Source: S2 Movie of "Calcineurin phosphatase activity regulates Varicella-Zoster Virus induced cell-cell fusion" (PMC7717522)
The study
The authors screen drugs with known cellular targets in a cell-cell fusion assay driven by VZV glycoproteins, then test selected drugs and host proteins in human melanoma (MeWo) cells, with and without VZV infection. Pimecrolimus binds the cell protein FKBP1A, and the complex inhibits the phosphatase calcineurin.

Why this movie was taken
It is the drug-treated half of a pair; the other movie shows infected cells given only the solvent DMSO. MeWo cells expressing LifeAct-tGFP (green, actin filaments) were infected with pOka-TK-RFP, a VZV carrying RFP fused to viral thymidine kinase (red, infected cells). Nuclei are stained with Hoechst 33342 (blue). Pimecrolimus (10 µM) was present from 2 hours after infection. Single panel, live confocal imaging at 20X, one frame every 8 min, from about 24 to 40 hours post infection, played at 5 frames per second. No scale bar or clock is visible in the two frames checked; a red and grey strip at the left edge is not explained.

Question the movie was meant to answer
In drug-treated cultures, what happens over time to the infected cells, their nuclei and actin, and the neighbouring cells?

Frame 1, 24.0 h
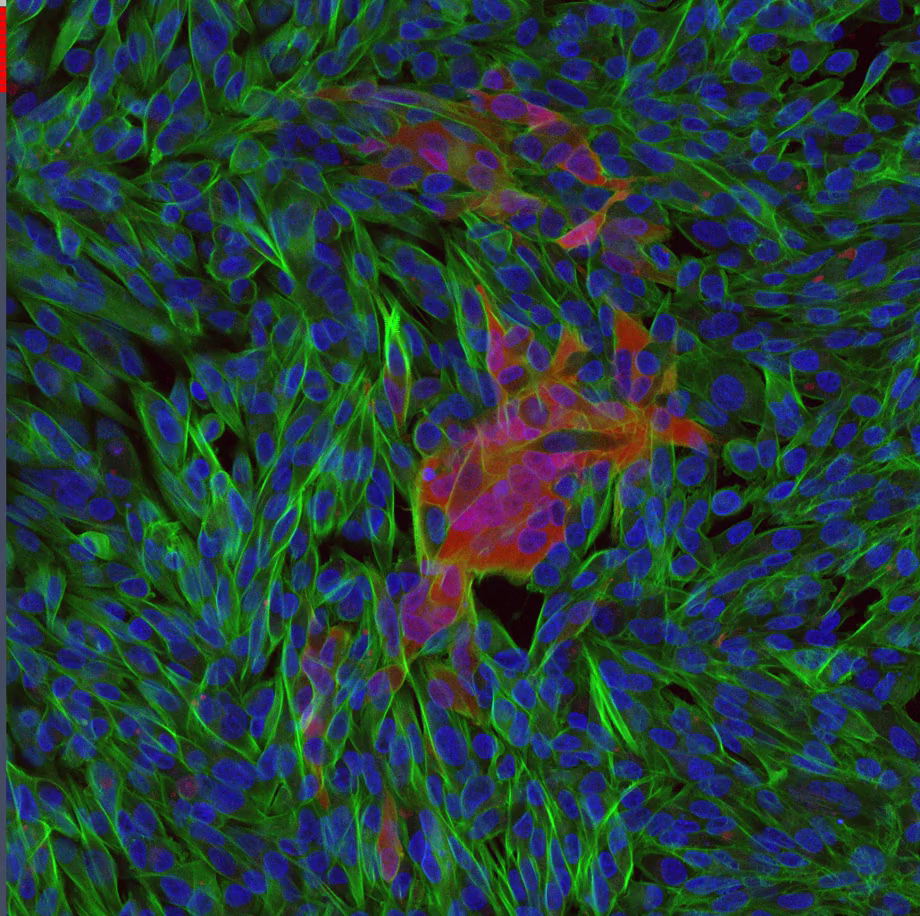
The system is a crowded sheet of human melanoma cells in which VZV passes from cell to cell. In VZV infection generally, glycoproteins gB and gH-gL reach the infected cell's surface and can fuse its membrane with a neighbour's, pooling cytoplasm and nuclei into a syncytium. Pimecrolimus bound to FKBP1A blocks calcineurin, so the movie tests whether losing this phosphatase's activity changes how infected cells fuse, reorganise and draw in neighbours. Drug exposure began 22 hours ago, so this frame is no untreated baseline, and the drug's effect can be judged only against the DMSO movie.

Infection is already established and focal. In the central focus, TK-RFP fills a broad, continuous territory holding many crowded nuclei with few clear actin borders between them, so fusion has probably already occurred despite the drug. Its pointed extensions reach between neighbours, and a spindle-shaped cell without TK-RFP lies across or within it, apparently still separate. Smaller foci above and below include individually outlined infected cells. Most surrounding cells remain elongated, with single oval nuclei and aligned LifeAct-labelled bundles, as expected of an intact monolayer. They lack detectable TK-RFP, although some could be infected too recently to show it.

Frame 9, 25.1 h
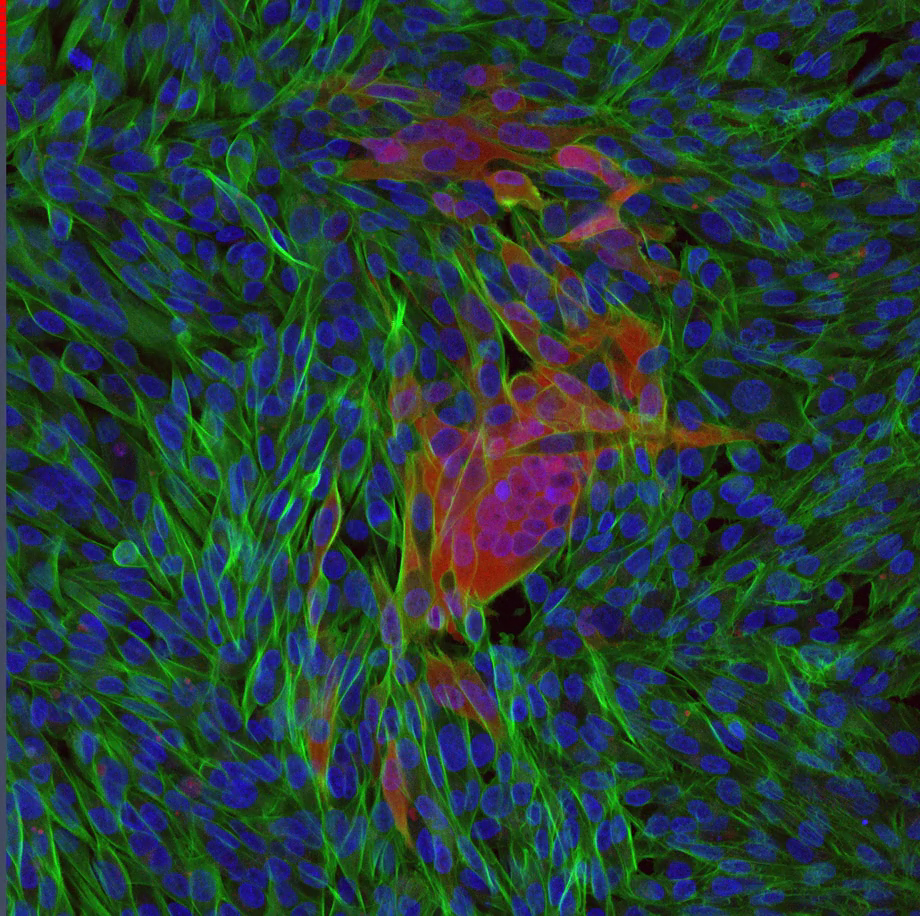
The central focus now behaves as a true syncytium, which firms up the earlier suspicion of fusion despite pimecrolimus. Over the hour its scattered nuclei gather into a compact, rounded group, packed in one TK-RFP-filled cytoplasm with no LifeAct borders between them. Gathering this orderly suggests active transport, probably by dynein along microtubules as in other virus-induced syncytia, though neither is labelled here.

The syncytium's lower margin advances into the neighbouring gap and straightens along an actin-rich edge, probably under tension, while the pointed extension on the opposite side steadily lengthens between uninfected cells.

TK-RFP becomes detectable in elongated cells between the central and upper foci. Most keep their own actin outlines, so they have probably begun expressing viral protein rather than already fused, though leakage through small fusion pores is possible. The spindle-shaped cell beside the nuclear cluster still excludes TK-RFP: contact alone has not made it fuse. The more distant monolayer remains intact.

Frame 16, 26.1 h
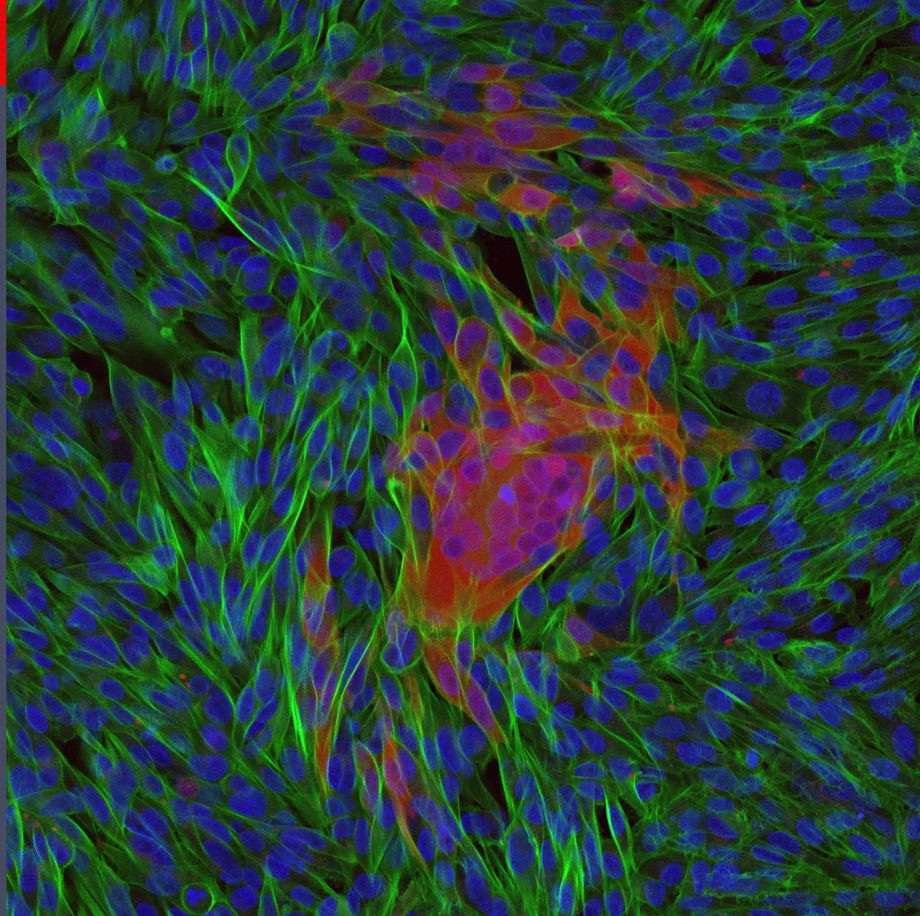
The central syncytium is still growing under pimecrolimus by taking in cells along its flank. At 25.1 h, slender actin-outlined cells lay over or within its TK-RFP-filled territory. Most of their outlines disappear by about 25.8 h, and the rounded nuclear cluster broadens to include nuclei on that side, consistent with membrane merger followed by nuclear gathering. Cells sliding out of the focal plane could mimic some of this. Fusion remains selective: the spindle cell beside the nuclear cluster and another along the flank both still keep their actin outlines at 26.1 h, with less TK-RFP than the syncytium around them, so an hour or more of contact has not yet merged them.

The syncytium's cortex reorganises too: its lower margin becomes a fringe of short actin bundles against TK-RFP-positive cells below. The pointed extension stops lengthening, dims and draws back slightly, while another process grows down between nearby neighbours, so outgrowth is neither continuous nor one-directional. Many cells in the upper focus keep separate outlines, showing that TK-RFP expression does not immediately bring fusion. The distant monolayer stays intact.

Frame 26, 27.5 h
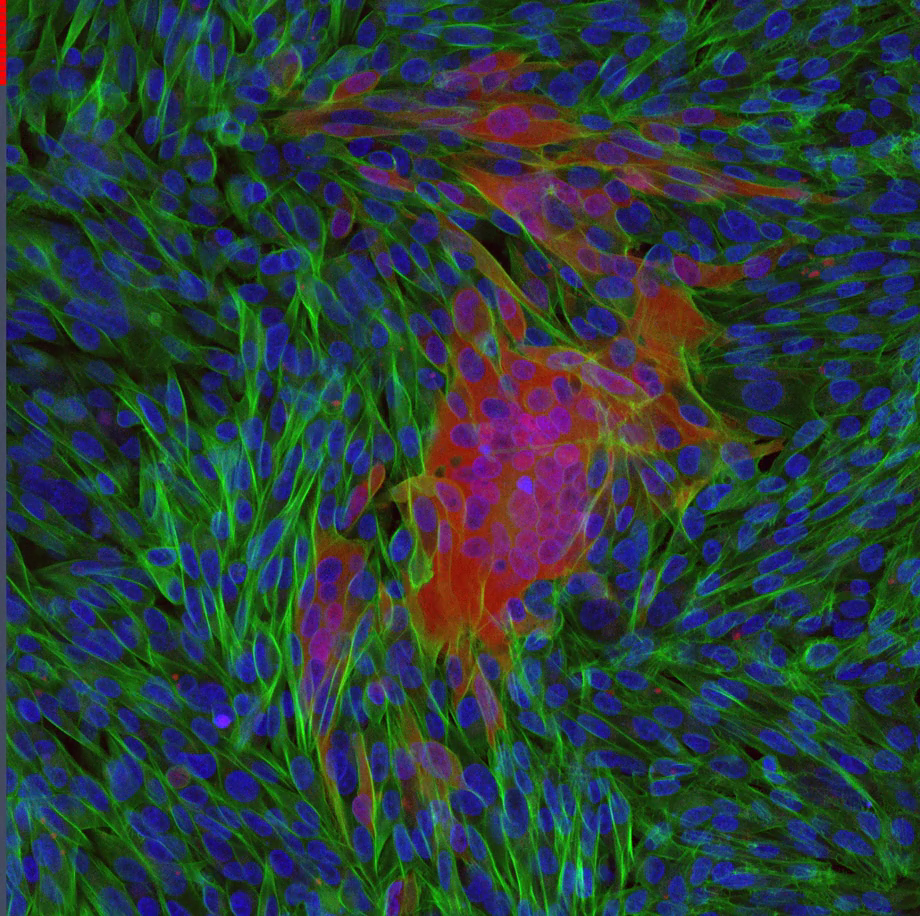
The central syncytium gains territory mainly by absorbing the infected cells that lay between it and the upper focus. At 26.1 h many still had their own LifeAct outlines. From about 26.8 h most of these borders are lost, and TK-RFP cytoplasm runs continuously around their nuclei. The formerly rounded nuclear cluster stretches toward this side, probably because newly acquired nuclei are joining it faster than they can be packed in.

The other foci are maturing too. Below and to one side of the syncytium, a narrow infected strand widens into a TK-RFP-filled body with several grouped nuclei, probably a second, small syncytium. Part of the upper focus likewise loses internal borders. Yet one TK-RFP-positive cell beside the central syncytium emerges as a separate, rounded cell by 27.1 h, then elongates, so even infected cells in close contact need not fuse promptly.

The syncytium's lower edge becomes lobed, while TK-RFP-negative neighbours keep rearranging as individual, motile cells.

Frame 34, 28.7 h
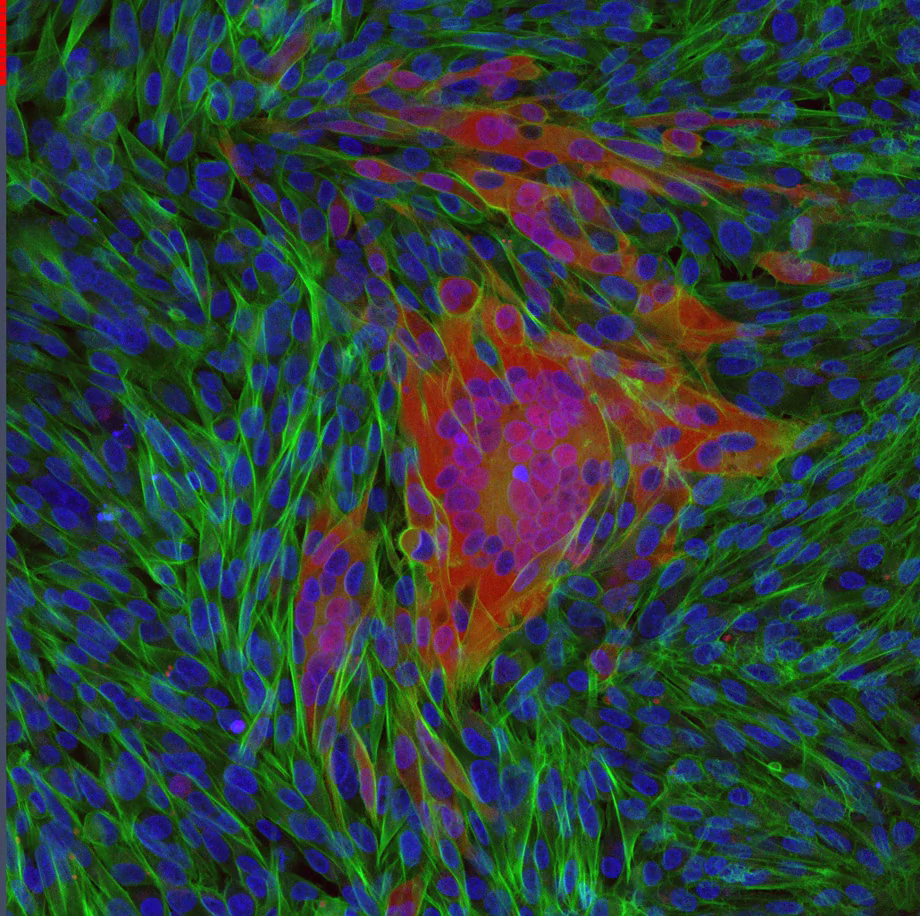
The central syncytium expands in bursts, and its nuclei reorganise around a common centre. Between 27.7 and 28.0 h, TK-RFP abruptly fills a tract of formerly TK-RFP-negative cells along its upper flank beside the uninfected sheet. So fast a rise fits fusion and cytoplasmic mixing better than new viral gene expression, although the syncytium spreading over or under neighbours could contribute. That margin then straightens along long actin bundles. On the opposite flank, the pointed region broadens into a TK-RFP-filled lobe with its own nuclei, while LifeAct bundles still divide parts of it.

The stretched nuclear cluster becomes a rough ring around cytoplasm with few nuclei by 28.7 h. Pooled centrosomes and Golgi probably occupy this centre, as in other syncytia, but neither is labelled.

Two rounded infected cells with intact actin rims persist at the upper edge. The second syncytium changes little, and many upper-focus cells remain separately outlined, so fusion is uneven under pimecrolimus.

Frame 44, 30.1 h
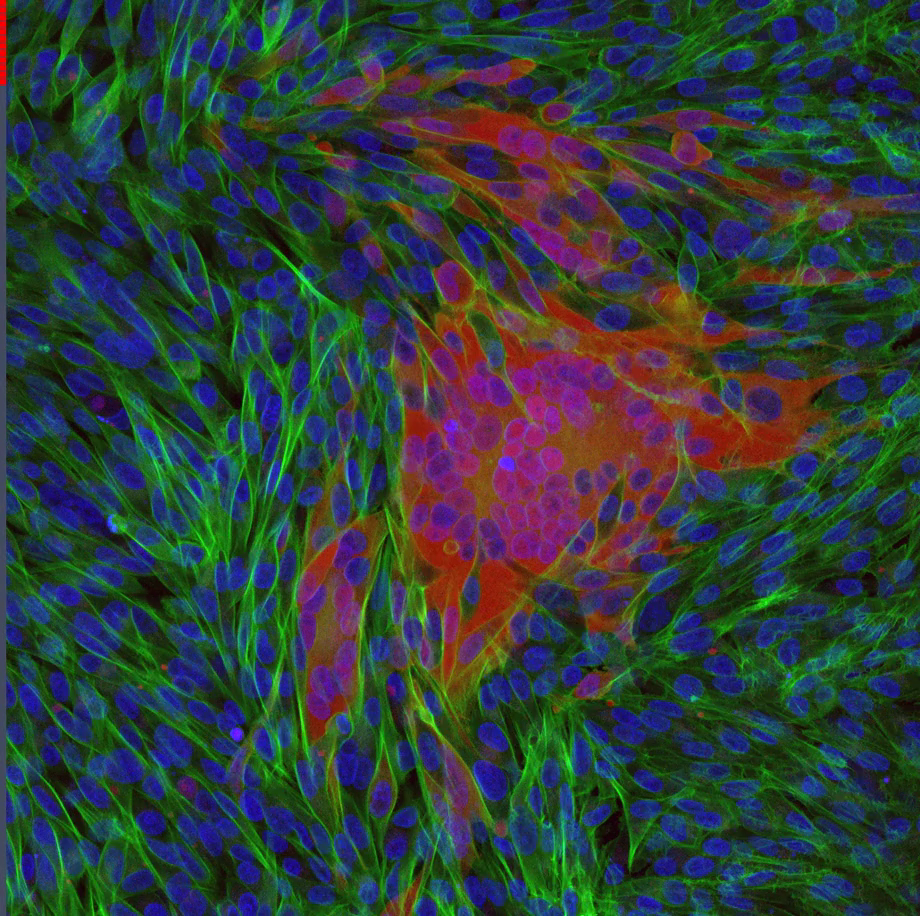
Under pimecrolimus, the second syncytium now repeats the central one's organisation on a smaller scale. At 28.7 h its nuclei were crowded through the middle; by 29.7 h they line the periphery around a nucleus-poor core, with long actin bundles along its flanks. This supports nuclear arrangement around a shared centre as a general outcome of fusion here, still without showing the pooled centrosomes and Golgi I suggested. It probably also gains a cell: a TK-RFP-positive neighbour rounds up at its lower end, presses against it by 29.8 h, then loses its separate outline by 30.1 h. Moving out of focus is the alternative.

The central syncytium makes its clearest single capture. A broad neighbour with one large nucleus, beside the side lobe and without detectable TK-RFP until about 29.4 h, fills within about ten minutes, so the lobe suddenly broadens. Only cytoplasmic mixing through a fusion opening readily explains such speed.

Its organising space also moves. Nuclei close in on the small pocket they ringed at 28.7 h, while a second nucleus-poor region, already present on the lobe side of the cluster, becomes the main core. One of the two rounded cells at its upper edge is no longer distinguishable after about 29.1 h; the other persists. The more distant monolayer remains intact.

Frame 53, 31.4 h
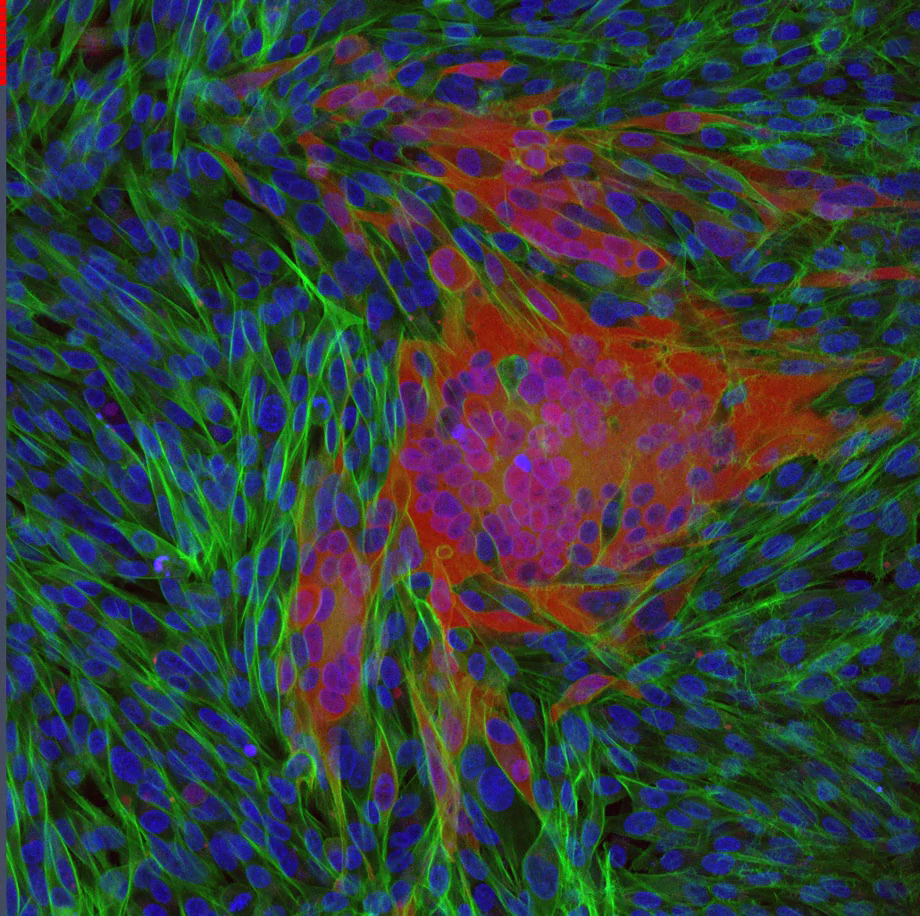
Under pimecrolimus, the central syncytium is consolidating territory as well as adding to it. Most of the actin borders dividing off its side lobe are lost, and TK-RFP cytoplasm now runs continuously from the core to the lobe's tip. The large nucleus of the cell captured at 29.5 h can be followed: it travels inward by more than its own diameter and by 31.4 h lies at the core's outer rim. This is direct evidence that acquired nuclei are drawn toward a shared centre, though the motor is not labelled. TK-RFP-poor cells with actin rims lie nearby, probably over the syncytium.

The cortex reorganises unevenly. The lower tail breaks up between 30.2 and 30.8 h, leaving a band of TK-RFP along a straighter margin and separately outlined infected cells below. This could reflect retraction, or cells that had only overlapped moving apart. On the flank, an arm widens toward the second syncytium from about 30.8 h, but outlined cells still separate the two bodies at 31.4 h.

One TK-RFP-negative cell at the upper edge rounds up and ends beside the nuclear ring, its actin rim intact. It probably lies over the syncytium unfused. The upper focus remains partly divided, and the distant monolayer is unchanged.

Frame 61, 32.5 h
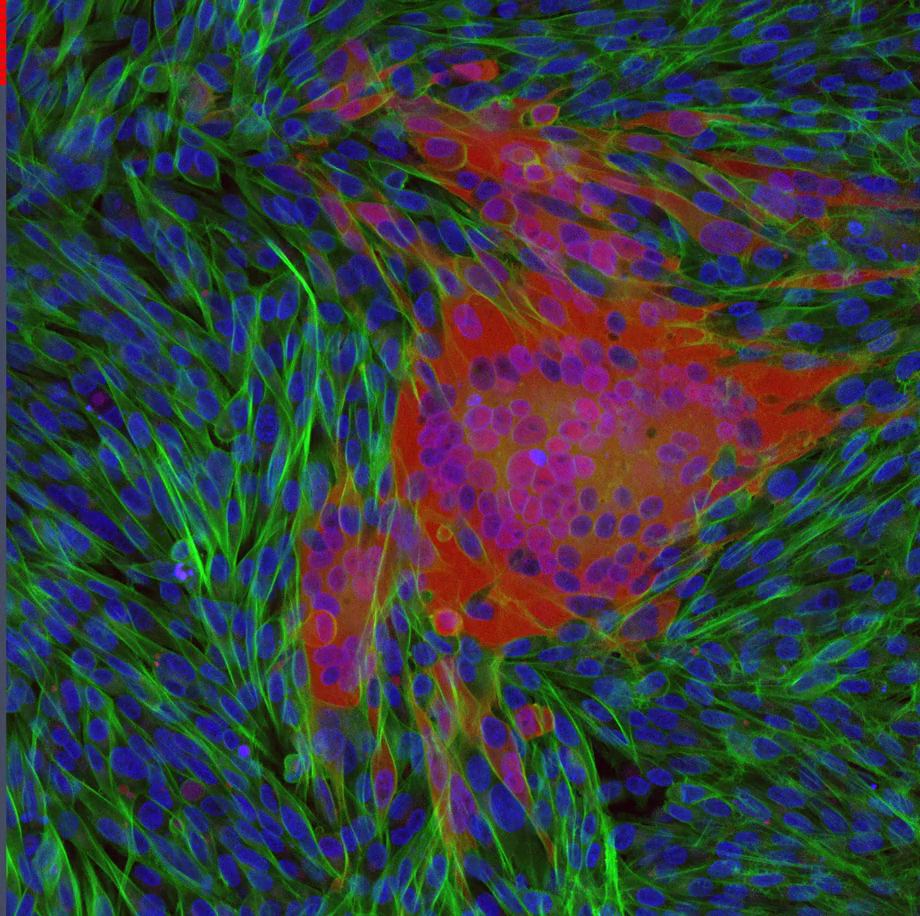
Fusion under pimecrolimus now consolidates the central syncytium's lower margin. At 31.4 h, actin-outlined cells, several without TK-RFP, separated the nuclear ring from an infected wedge below. From about 31.8 h these divisions fade, and by 32.4 h TK-RFP cytoplasm is nearly continuous from ring to edge. A TK-RFP-negative spindle cell at the ring's lower rim also loses its outline by 31.9 h. Nuclei with little TK-RFP line that rim, probably recent arrivals that have not yet accumulated the protein.

At the upper edge, the TK-RFP-negative cell I judged unfused disappears by about 31.8 h, and the long-lasting rounded infected cell by 32.1 h, as TK-RFP broadens nearby. Both probably fused late, though moving out of focus remains possible.

Not every infected cell joins: one below contracts from a spindle into a compact body by 31.8 h, and another rounds up beside the lower margin by 32.4 h, both keeping actin rims. Rounding may reflect lost adhesion; neither shows clear death. The second syncytium remains separate.

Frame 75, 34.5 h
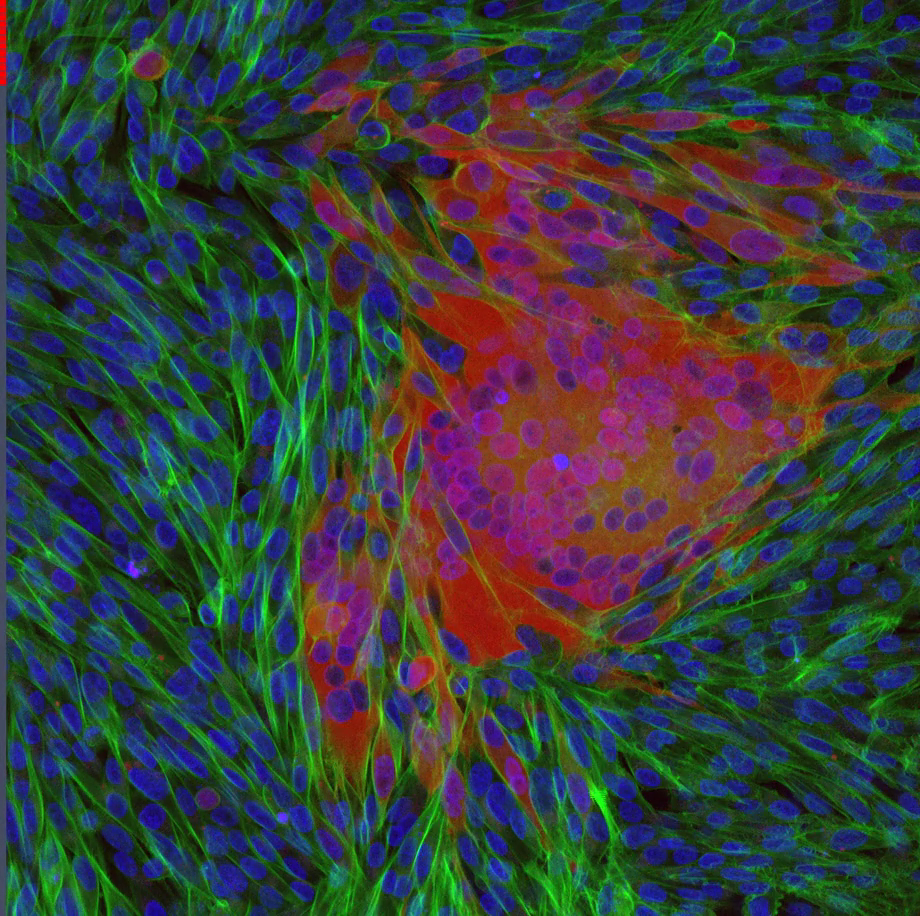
Under pimecrolimus, the second syncytium captures a neighbour in a clear sequence: weak TK-RFP first, then border loss, then nuclear movement. Until about 33.8 h its lower end stops at a curved rim, beyond which lie two side-by-side nuclei in faintly TK-RFP-positive cytoplasm. By 34.2 h the rim is gone and TK-RFP runs through to the tip; by 34.5 h two TK-RFP-poor nuclei sit against the cluster. This supports my reading of such nuclei as recent arrivals, and the quick inward shift fits active transport. The faint early signal could mean new viral expression, or a small pore leaking before full merger. A rounded, actin-rimmed cell within the body's outline persists, probably overlying it unfused.

The central syncytium mostly remodels: its pointed side lobe shortens as its core extends toward it, and its lower flank straightens along long actin bundles, suggesting cortical tension. Individual cells now overlie its edge facing the second syncytium. A rounded infected cell becomes conspicuous far from the main foci by 33.8 h.

